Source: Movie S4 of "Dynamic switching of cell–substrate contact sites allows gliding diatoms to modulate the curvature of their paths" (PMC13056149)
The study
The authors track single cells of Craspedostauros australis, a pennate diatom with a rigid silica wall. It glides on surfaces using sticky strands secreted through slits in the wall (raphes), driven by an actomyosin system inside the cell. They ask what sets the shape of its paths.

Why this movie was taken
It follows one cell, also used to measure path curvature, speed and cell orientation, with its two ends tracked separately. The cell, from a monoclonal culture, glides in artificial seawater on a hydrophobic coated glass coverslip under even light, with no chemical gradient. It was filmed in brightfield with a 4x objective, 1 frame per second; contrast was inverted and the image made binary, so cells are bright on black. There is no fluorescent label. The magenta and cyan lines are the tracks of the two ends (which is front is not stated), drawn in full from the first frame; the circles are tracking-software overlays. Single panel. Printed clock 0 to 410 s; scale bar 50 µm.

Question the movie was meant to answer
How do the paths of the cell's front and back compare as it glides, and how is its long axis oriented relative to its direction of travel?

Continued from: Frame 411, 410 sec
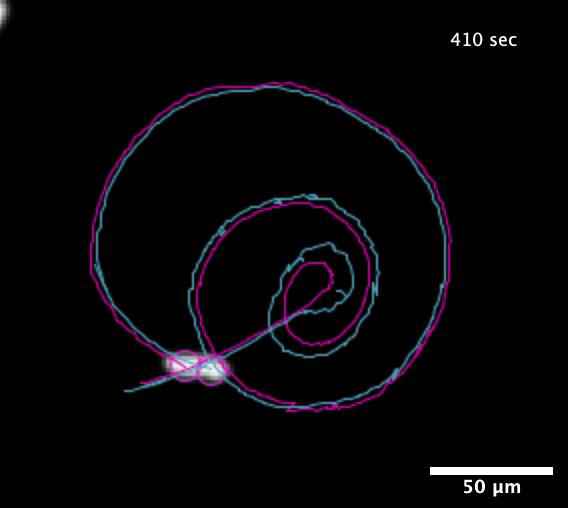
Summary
This *Craspedostauros australis* cell glides as a rigid rod, so it steers only by rotating its whole body. In this species raphid-specific myosins move opposite to the cell's travel (PMC11420354), as expected if they pull adhesive strands along the raphes; the silhouette shows only the resulting motion. The cell first ran nearly straight at about 3.6 µm/s (0-22 s), then stopped for about 5 s. It restarted by pivoting near its front, about 195° at 26-52 s with a turning radius of only 11 µm, and entered a counterclockwise arc at about 1.5 µm/s. The turn tightened again at 69-75 s (about 14 µm), then opened to about 30 µm by 105 s and roughly 75 µm by 315-367 s, before averaging about 57 µm to 410 s. Speed dipped briefly near 140, 198 and 293 s and rose to about 2.4 µm/s after 341 s. The cell turned nearly three times, with the same end always leading. Probably the front raphe branch held the surface while the rear half was loosely attached or lifted. Why the radius then varied, partly independently of speed, is not shown; changing sideways traction is one possibility.

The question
On the straight run the two ends nearly share one path, and the long axis lies within about 6° of the direction of travel. Once the cell turns, the rear follows a longer path outside the front's. The axis points inward of travel by about 45° in the pivot (26-52 s), 25-40° in the tight loop (69-86 s), about 15° at 105-211 s and 10-12° on the widest arcs (263-410 s). The front moves almost along the axis while the rear slides outward. The movie answers clearly for this cell; the angles are good to a few degrees. The track lines exchange ends near 220 s, so their later swap in order is not a change in the cell. The cause of the tilt remains unseen.

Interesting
1. The point that does not skid sits 7-8 µm ahead of centre in the pivot and 10-12 µm ahead on the wide arcs, always within the front half. Sure of the position, less of the cause: front-half contact fits, but a sideways push from a rear raphe would look the same. Interference reflection of other cells in this study (Movies S6 and S7) shows cells turning with only one half on the glass, and S7 shows a straight run giving way to tight circling when one half lifts. In S6 the lifted half can be the leading one, so front contact cannot be assumed for every curve. Interference reflection of a cell on a widening path like this one would test it.

2. The turn stays counterclockwise for over six minutes while its radius changes severalfold, often without a matching change in speed. A lasting structural or adhesive asymmetry could set the handedness. Sure for this cell, not for the species; a second cell nearby also bends counterclockwise, but very gently (about 0.4°/s). Slower gliding on more curved paths is known in five other diatom species (PMC11962607). Tracking many cells, before and after reversals, and partly inhibiting actin or myosin would test whether handedness persists and curvature changes separately from speed.

3. The cell crosses its own straight-run path three times. At 61-74 s its turning more than doubles as it crosses; at 191-206 s it slows from 2.2 to about 1.2 µm/s and then recovers; at 404-410 s nothing visible changes. In a non-photosynthetic diatom, cells speed up on existing trails (PMC10547550). Any effect here is inconsistent, and similar dips occur away from old path. Tentative: three crossings. Staining trails with lectin and tracking many crossings would test this.

